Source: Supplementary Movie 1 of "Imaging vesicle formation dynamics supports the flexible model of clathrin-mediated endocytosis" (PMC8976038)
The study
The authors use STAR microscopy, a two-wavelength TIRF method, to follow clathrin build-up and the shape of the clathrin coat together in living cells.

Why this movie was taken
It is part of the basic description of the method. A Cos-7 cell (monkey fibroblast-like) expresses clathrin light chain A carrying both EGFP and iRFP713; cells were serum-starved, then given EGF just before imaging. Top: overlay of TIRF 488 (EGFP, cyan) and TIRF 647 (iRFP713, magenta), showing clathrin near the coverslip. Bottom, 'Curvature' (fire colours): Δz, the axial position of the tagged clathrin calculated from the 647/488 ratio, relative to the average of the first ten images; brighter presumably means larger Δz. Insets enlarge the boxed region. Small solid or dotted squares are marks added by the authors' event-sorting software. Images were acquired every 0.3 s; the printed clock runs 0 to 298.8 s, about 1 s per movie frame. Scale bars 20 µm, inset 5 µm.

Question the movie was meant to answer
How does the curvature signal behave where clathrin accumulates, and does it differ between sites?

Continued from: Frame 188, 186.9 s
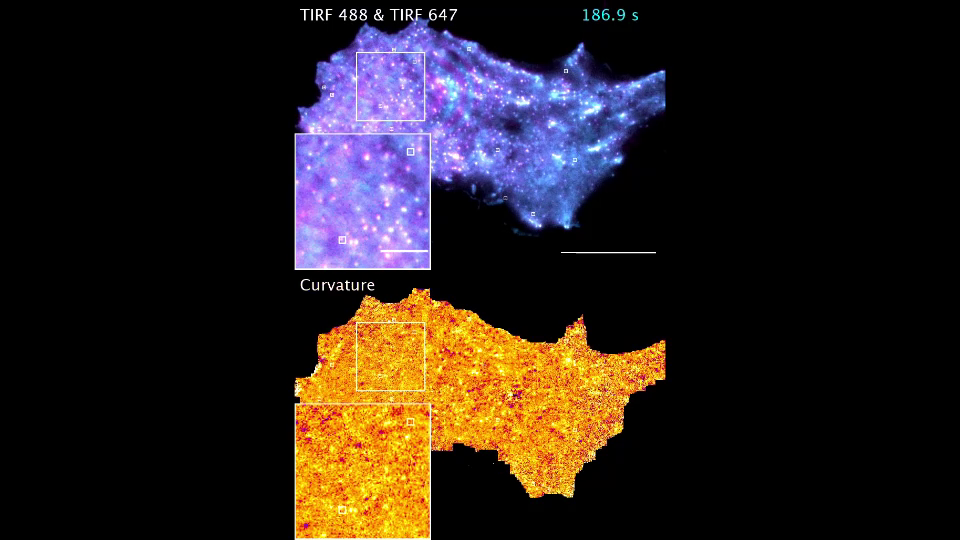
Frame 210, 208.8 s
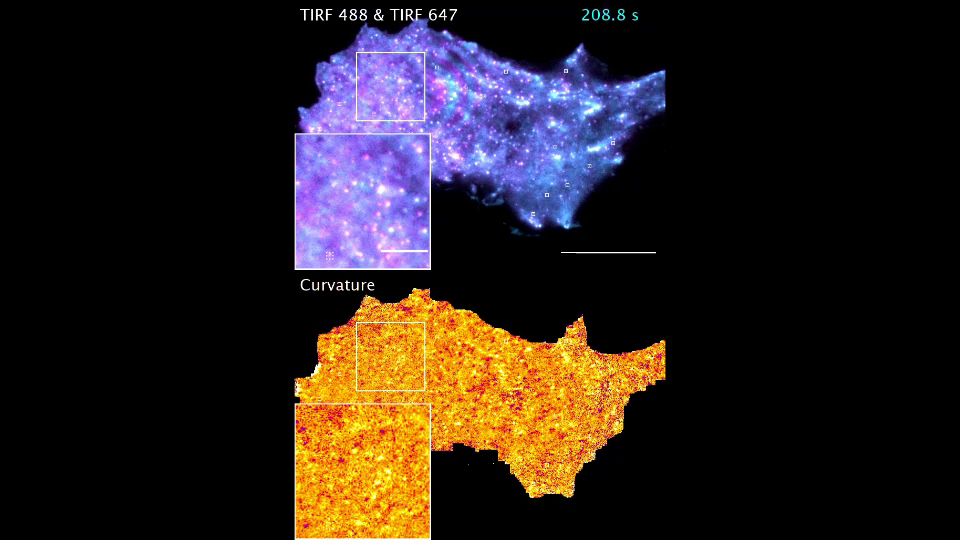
The cell keeps turnover near balance, with about thirteen marked sites at both ends of the interval, but most of the membrane now starting coats has moved. Left-side and upper-margin sites marked at 186.9 s mostly drop out, while new ones appear on the right side and in the lower lobe, by about 198 and 202 s and again by 208.8 s. The earlier left-side cluster was therefore probably a local fluctuation. The sites in the upper-right projection and at the lobe's tip persist throughout; one in the lobe lasts under about 11 s, perhaps an unstable cluster or a tracking loss.

In the enlarged region, the upper-right site is unmarked by 190.8 s and the lower-left one by about 199 s, the latter without bending. The high-Δz puncta beside it lose clathrin and Δz together by about 194 s, which fits a short-lived curved coat. Near the middle of the row, where a curved coat left at about 160 s, a new one has formed: clathrin returns from about 184 s and Δz is high again by 190-200 s, so this patch of membrane is reused. A punctum right of centre looks brighter by about 200 s, probably from clathrin gain or neighbouring coats merging optically, but high Δz near it at 208.8 s is only beginning to show.

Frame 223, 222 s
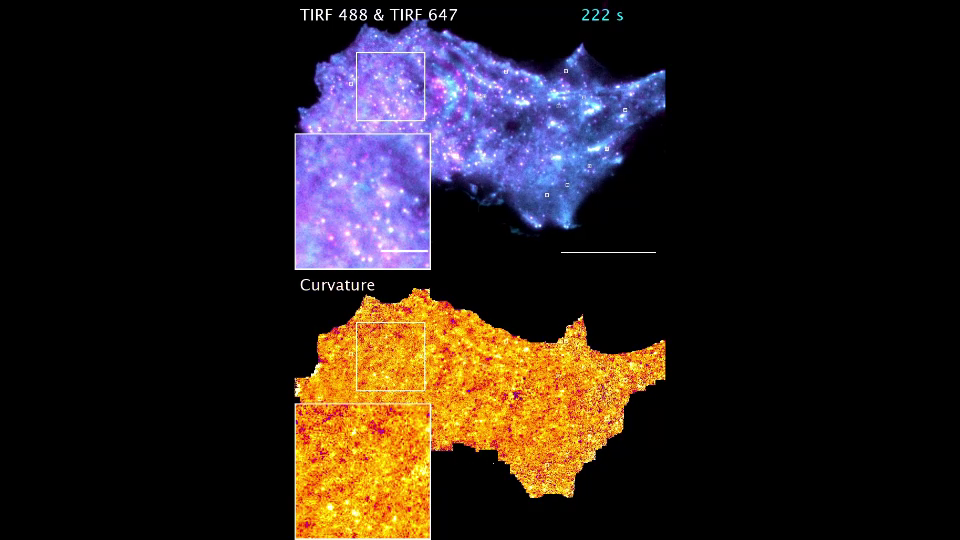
A coat in the enlarged region may be completing the bend-then-leave sequence of the first one. The punctum right of centre, brighter since about 190-200 s, carries a compact high-Δz spot that builds from about 209 s, peaks at 214-218 s and fades by 222 s, while its clathrin also drops by roughly a third by about 224 s. This fits a pit deepening late and then leaving or uncoating from a larger patch of clathrin that remains, so my earlier suggestion of merging neighbours is weaker. Arc bands also reappear in Δz at 216 s, but the peak outlasts them. The re-formed coat near the row's middle holds high Δz, and another punctum above it gained clathrin and Δz together from about 205 s. Two high-Δz spots appear among the lower-left puncta at 222 s, too recent to call bending.

Turnover remains near balance, at about twelve marked sites. The lobe-tip site drops out by 213 s, as does the enlarged region's dotted one, where clathrin brightened and fell while Δz stayed near background, a flat event by the authors' classification. Sites near the lower centre and in the right of the lobe are marked for under about 9 s, perhaps unstable clusters. On the right edge, a site marked by about 214 s sits just beside an older one, which ends by 222 s, possibly a reused hotspot. The EGFP-rich patches persist.

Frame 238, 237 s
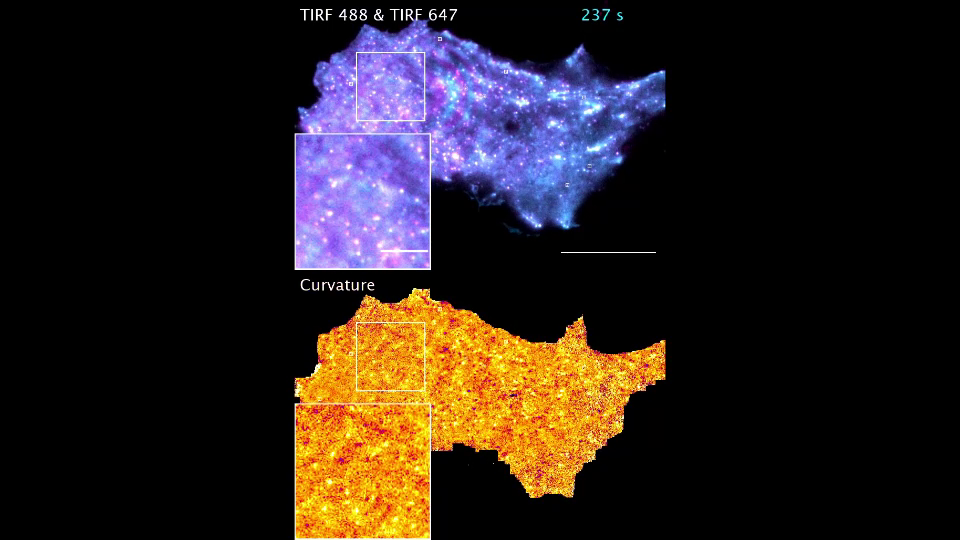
The cell loses more marked coats than it gains, falling from about twelve sites to seven, so turnover tips briefly toward loss. On the right, the site beside the EGFP-rich patch drops out by about 227 s. The upper-right projection site follows by about 232 s and one in the lower lobe by 237 s. Both of these had Δz that climbed over their marked life and fell to background once their clathrin went, so they were probably curved coats that left. Replacements are marked along the upper margin by about 232 s and at the lower-left edge by 237 s, while sites on the left and in the lobe persist.

In the enlarged region, the re-formed coat near the row's middle and the punctum above it lose clathrin and high Δz together between about 222 and 235 s, again the order expected of curved pits leaving. Of the two lower-left high-Δz spots seen at 222 s, the right one stands out again at about 227 and 237 s, close to clathrin puncta, so a curving coat there is plausible, though it is not continuously high; the left one fades. Two dotted marks, the authors' sign for flat events, last several seconds: one shows almost no clathrin gain, the other gains clathrin with at most a weak Δz rise. The EGFP-rich patches persist.

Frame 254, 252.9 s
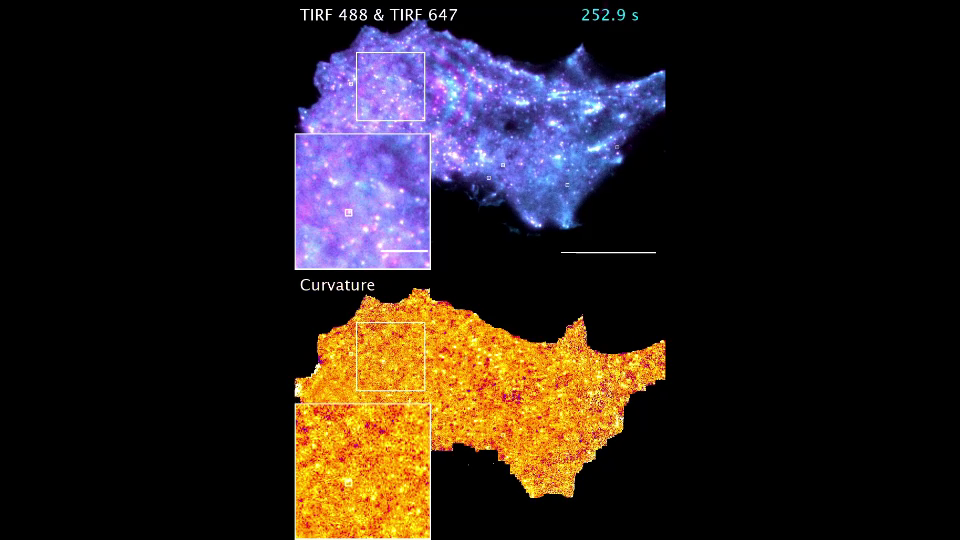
The cell renews most of its marked coats with little net change, seven sites becoming six, so the drop seen at 237 s has nearly levelled off. Sites at the upper margin and near the right-hand patch drop out by 240 s, and others in the upper right and upper margin follow by about 245 and 248 s. At the two upper-margin sites Δz stands well above its level before and after, and falls as clathrin goes, so these probably were curved coats that left. New sites appear near the lower margin by about 242 and 253 s and on the right edge by 245 s. Two, on the left and in the lobe, persist throughout.

In the enlarged region, a site marked by about 245 s quickly gains clathrin, and Δz rises with it to a compact peak at about 249-252 s. This looks like early bending during assembly, as in the first coat. The recurring lower-left high-Δz spot no longer stands out, so its coat may have left or uncoated, or the signal was noise, weakening the earlier case for curvature there. The coat at the row's left end remains bright in clathrin.

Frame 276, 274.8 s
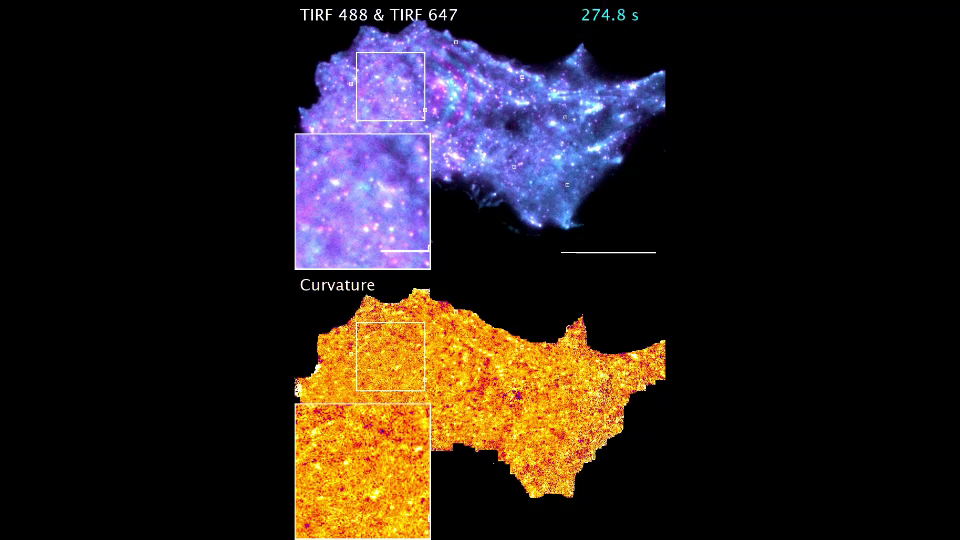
The cell continues local coat turnover with little net change, six marked sites becoming seven, and only the left-side and lobe sites last throughout. The coat that looked like early bending in the enlarged region completes a short cycle: its clathrin and Δz fall together after about 253 s, and it is unmarked by 259.8 s, roughly 15 s after it was first marked. That supports a small, fast pit, although clathrin and Δz climb again at the same spot from about 265 s, so a second coat may be following on the same patch.

Two lower-margin sites end by about 257 and 260 s. New sites appear beneath the upper margin by 257 s, at the enlarged region's right border by 264 s, near the lower centre by 271 s and farther along the upper margin by 274.8 s. One above the dim central area is marked only near 268 s, too briefly to interpret.

In the enlarged region at 274.8 s, high Δz lies close to a lower-centre punctum, a possible bending coat if it persists, and the long-lived coat at the row's left end again has high Δz. Some bright puncta right of centre lack a matching Δz peak, but several of these were already there in the first seconds, and Δz is measured against that starting shape, so they may be flat or may have been curved all along.

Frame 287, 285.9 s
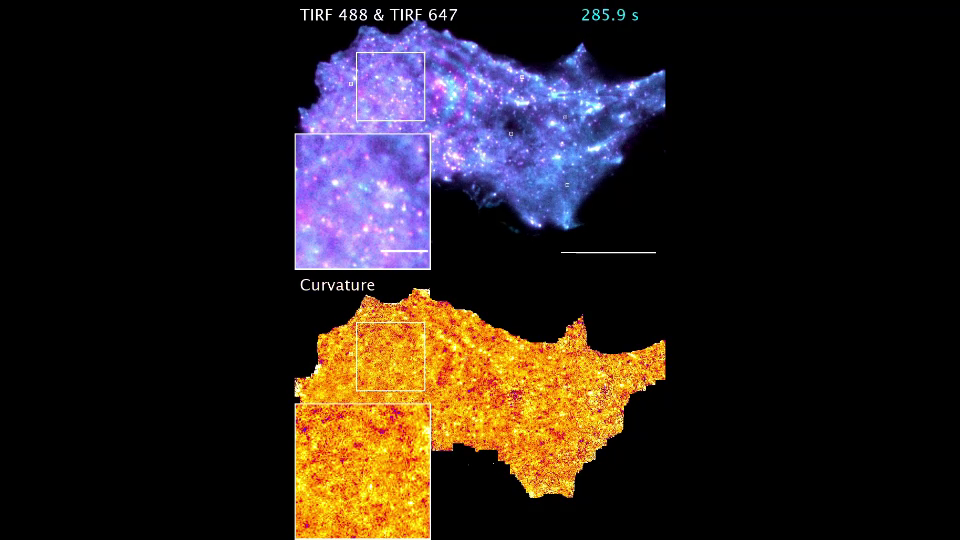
The cell loses slightly more marked coats than it gains, seven sites becoming five, the lowest count in a while and probably a chance dip in asynchronous turnover. The lower-centre site ends by 276.9 s, marked for only a few seconds, so it was probably an unstable cluster or a tracking loss. The site on the enlarged region's border ends by 283.8 s after about 20 s. The upper-margin site that appeared at about 275 s ends by 285.9 s, after a Δz rise that fits a brief pit. The one first marked near 257 s, beneath the margin farther along, is still there and its Δz has crept up. One new site appears just below the dim central area by 279.9 s. The left-side and lobe sites have now stayed marked for about 65 and 78 s. Δz has climbed slowly on the left but risen and fallen back in the lobe, so long-lived coats also differ.

In the enlarged region, the high Δz near the lower-centre punctum at 274.8 s is gone, and the clathrin at that spot fades over the same seconds, by about 283 s. That fits a small curved coat that left better than noise. Some puncta right of centre look more distinct from about 282 s, without a matching Δz peak.

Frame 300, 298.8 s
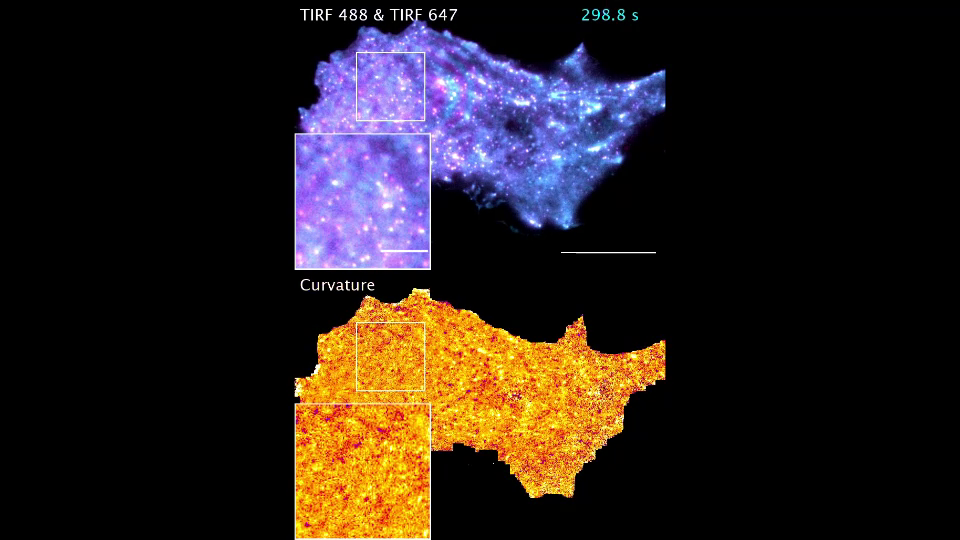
The cell is still endocytically active as the movie ends: clathrin puncta remain abundant across the basal membrane, and the EGFP-rich patches and bright puncta right of centre in the enlarged region persist. All tracking marks nevertheless vanish by 294.9 s without any matching loss of clathrin, so the software probably rejects events cut off by the end of recording. My reading of the low count at 285.9 s as a chance dip in turnover therefore looks doubtful.

The left-side and lobe sites lose their marks by 288 s, after about 65 and 79 s. Two new sites, left of the dim central area and at the lower margin, are marked for only a few seconds, too close to the end to interpret.

In the enlarged region, the coat at the row's left end is still bright but its Δz is declining, and several bright puncta have none. Across the movie, many newly formed coats, marked and unmarked, raised Δz as they gained clathrin and lost both together, while some, including the dotted ones, gained clathrin and stayed flat. Single traces remain noisy, and coats already present at the start cannot be judged, because Δz is measured from their starting shape.

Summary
The Cos-7 cell takes up cargo through clathrin coats on its basal membrane. From other work, adaptors recruit triskelia, the membrane bends into a pit, dynamin cuts the neck and Hsc70 with auxilin strips the coat. Rising clathrin loses EGFP signal faster than iRFP713, so Δz climbs.

Clathrin puncta were abundant from 0 to 298.8 s, with no lasting cell-wide shift in Δz. One coat was followed nearly whole: faint at 6 s, distinct by 18 s, climbing in Δz from about 15 s, losing EGFP before iRFP713 at 34-37 s and gone by about 42 s, probably by scission and uncoating. Others repeated this more weakly. In the row of puncta in the enlarged region, coats held high Δz for tens of seconds, and three lost clathrin and Δz together at 150-164 s. Others ended the same way at 214-235 s. EGFP-rich patches persisted throughout. The authors give solid marks to events classed as curved and dotted marks to flat ones; marks are absent in the first seconds and after 294.9 s, so they cannot give a turnover rate.

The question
Yes: Δz generally rises where new clathrin accumulates, and sites differ. Averaged over 50 solid-marked sites, clathrin and Δz rise together over about the first 10 s, hold, and fall together within a few seconds as the mark ends. That average fits bending during assembly, as reported for one class of coat elsewhere, where other coats bend after assembly (PMC5789089). Single sites scatter widely: about 70% rise further during the mark, and one solid-marked site (177-198 s) shows no rise. Of five dotted sites in the enlarged region, four show no clear Δz rise and one only a weak rise; in three of those four clathrin clearly brightens, as flat assemblies would. Unmarked coats also curve. Of new puncta in the enlarged region picked by EGFP alone, 43% sit at a Δz reached by 7% of random places.

Coats present in the first seconds behave differently, because Δz is measured from their own shape: on average they show almost no rise, and where they leave, Δz drops below zero. The compact low spots are mostly such vacated sites, so low Δz does not mean flat clathrin. Display scaling, mark outlines, illumination bands and iRFP713 noise, which enters both signals, limit single-site readings, and Δz cannot separate a deepening pit from a departing vesicle.

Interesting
1. Streak-like EGFP-rich patches near the right and lower edges persist for about 300 s, almost unchanged. They could be clathrin plaques, which in other cells outlive pits (about 270 s against 60 s, PMC2731173) and can hold activated EGF receptor and integrin β5 (PMC8850434), or simply membrane pressed to the coverslip. Persistence is certain, identity is not. Imaging integrin αvβ5, AP2, paxillin and a membrane dye would distinguish these.

2. Clathrin starts may reuse sites. Near the middle of the row, a curved coat leaves by about 160 s, and clathrin and Δz return in almost the same place from about 184 s and leave again by about 230 s. This could reflect an endocytic hotspot, seen in some cell types but rare in others (PMC2731173); one clear case is not proof. Testing the spacing and timing of starts against randomised positions, with AP2 labelled, would help.

3. Faint, branched, tagged material outside the lower-left margin extends further and becomes more branched between 0 and 298.8 s. It could be retraction fibres, a thin protrusion or a neighbouring cell. The change is clear, its cause is not. Membrane and actin labels, with longer imaging with and without EGF, would test this.

